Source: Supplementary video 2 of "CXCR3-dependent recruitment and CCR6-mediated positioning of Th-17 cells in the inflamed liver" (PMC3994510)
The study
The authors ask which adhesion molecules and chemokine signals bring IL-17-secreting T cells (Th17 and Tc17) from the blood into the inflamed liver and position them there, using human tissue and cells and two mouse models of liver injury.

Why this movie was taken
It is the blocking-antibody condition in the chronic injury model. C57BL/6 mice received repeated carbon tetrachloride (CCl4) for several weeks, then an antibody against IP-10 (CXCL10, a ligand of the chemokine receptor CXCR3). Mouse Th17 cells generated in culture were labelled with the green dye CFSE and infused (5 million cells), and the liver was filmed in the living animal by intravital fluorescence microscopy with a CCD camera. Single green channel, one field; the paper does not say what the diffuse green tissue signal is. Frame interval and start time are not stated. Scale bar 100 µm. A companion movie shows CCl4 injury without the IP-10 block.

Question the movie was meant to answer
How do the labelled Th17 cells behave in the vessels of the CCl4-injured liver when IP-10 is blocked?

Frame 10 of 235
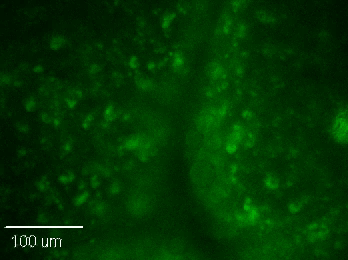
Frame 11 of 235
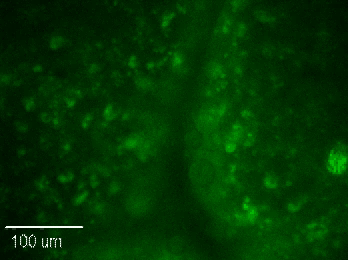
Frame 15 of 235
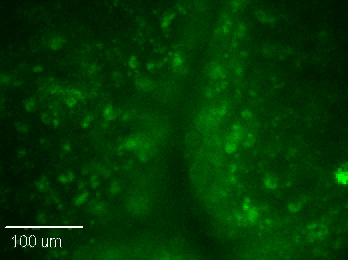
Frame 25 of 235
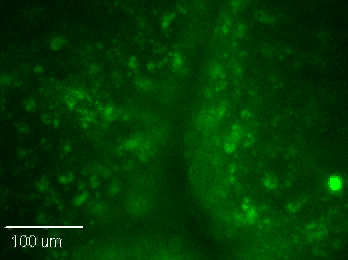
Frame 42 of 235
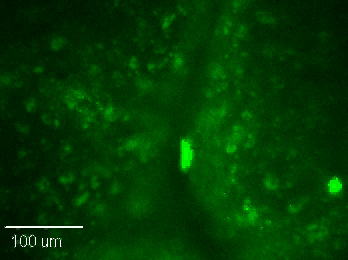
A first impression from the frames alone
One feeding route both holds and passes cells, and the clear holds cluster locally. Seen: cells entering at frames 8, 59 and 119 use nearly the same edge path. The first and third stop, while the one from frame 59 runs on to the venule margin. The three clear holds lie within about 90 µm of one another. Inference: a local niche (adhesion molecules, other chemokines, Kupffer cells, collagen-narrowed sinusoids) may favour stopping, with cell-to-cell differences or a branch just downstream setting the fate. With three holds, chance clustering or preferential delivery to this area is not excluded.

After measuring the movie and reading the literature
Shared entry, but the passer missed stopping sites
In an injured mouse liver, four labelled T cells came in by the same short stretch; three stopped and one passed, but the passing cell did not cross any of the three stopping places, so the nearby stops need no special sticky spot.

The central test of a sticky route, stops per passage in outlined vessels, cannot be run: there is no plasma dye, depth, frame interval or adhesion marker. What can be read is where each cell went.

Labelled T cells do enter the right side by a common inlet. The first reader's three cells and the small cell of frame 81 enter within a few pixels of one another, so 4 of 4 clear entries share it: three end in long holds and one passes. The holds are 52, 73 and 89 um apart, as claimed.

The claim that this route both holds and passes cells holds only for the upstream stretch. The two large stopping cells run together for about 80 um; the passer and the small cell run together for about half of that. By mid-field the passer is about 22 um from the large cells, stable over blob thresholds, and its outline covers 0 of 3 stopping sites. Against a clean split, blurred outlines still overlap until then. The simplest biology is an inlet opening into several sinusoids, so the fates were not decided at one common place. The first reader allowed for a downstream branch; the paths favour it but do not show vessels.

The clustering is weaker than it looked. A fourth cell-like signal, apparently deep, arrives at far left in frames 14-18 and stays, some 270 um away; a later cell crosses that spot and continues. Three uniform points would be this close in about 1% of draws and any three of four in about 4%, which speaks for a cluster, but cells delivered by one inlet are expected to stop near one another. In the unblocked CCl4 movie holds are spaced as random, in a test with power near 1 for planted triplets; the ConA movies also look random, but with weak power. In one of three companion movies, two cells in file on one apparent route have different fates, so mixed fates are not special to this patch or to the block.

The paper counts adherent and free-flowing cells and plots residual adhesion under the block; its figures and supplements that I opened do not map stops onto routes. Earlier intravital work already contrasts lodging at sinusoid entrances with more even sticking inside sinusoids, and stationary with flowing T cells.

Seen: a shared inlet, paths that part, three local holds, one distant hold. Untested: why cells stopped. A niche is not excluded, least of all on the stretch shared by the two large cells, but nothing positive supports it.

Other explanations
1. Local adhesive niche, about 10%. For: 3 stops within 89 um, chance 1.1% under uniform delivery, and a pause nearby. Against: sites 52-89 um apart, the passer crossed none of them (0 of 3), a fourth hold about 270 um away. Needed test, not possible here: stops per passage in outlined vessels with markers.
2. Mechanical lodging as main cause, about 12%. For: CCl4 scarring (Fig. 4C); large holds look 15-20 um wide. Against: widths are inflated by saturation and blur; the small cell (about 10 um) also stops. Not separable from adhesion.
3. One of the held cells diverting a later cell, about 3%. The third cell turns off close to the first held cell (27 um). A single event.
4. Separate vessels at different depths superposed at the entry, about 10%. Entries are blurred and later sharpen, so depth changes; a shared vessel is likely but unproven.
Cell-to-cell differences may act under any of these: flux about 11k, 29k, 40k, 50k, confounded by depth and saturation.
5. Splice, duplicate or drift artefact: unlikely (no duplicate frames; drift at most about 4 px).

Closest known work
Nearest: PMC2364062 (opened, passages). Intravital liver imaging of injected tumour cells: large C26 cells lodge at sinusoid entrances, mostly periportal; lymphoma cells stick within sinusoids, more evenly spread, with blood still flowing. Same: where circulating cells stop, lodging versus adhesion. Differs: tumour cells, no fibrosis, counts per zone rather than fate per route.
PMC3743839 (opened, passages): CD8 T cells in naive mouse liver are stationary or move at bloodstream velocity. Same: both fates side by side. Differs: cell type, malaria model, no shared-route analysis in the passages read.
PMC7527534 (opened, passages): review; CD8 T cells dock on platelets in sinusoids, CXCL9-CXCR3 draws iNKT cells to Kupffer cells. Same: candidate local docking sites.
PMC4460118 (title and opening only): CXCL9/10 and CD4 T-cell recruitment in ConA liver.
Left as new: only the per-cell description, in one field, of 4 Th17 cells from a common inlet with 3 stops and 1 pass.

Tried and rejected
My first reading, that the four cells fan out separately after about 40 um, was too strong: they diverge as two pairs, and blurred outlines overlap to y 139-156 (passer against stoppers) or 167 (the two large stoppers). Automatic detection of new persistent spots was swamped by tissue drift against static grains and not used. The hold detector also circles static grains in the main movie, so spacing was not tested there; companion counts (20-37, 14-16, 4-8 by threshold) may include static non-cell spots and spots present from frame 1. Uniform-placement chance (1.1%, 4.1%) was not accepted as niche evidence because delivery was not uniform and the set was chosen after viewing. Seven literature searches plus one on networks showed no title or abstract opening on per-route T-cell fates in liver; a limited search.

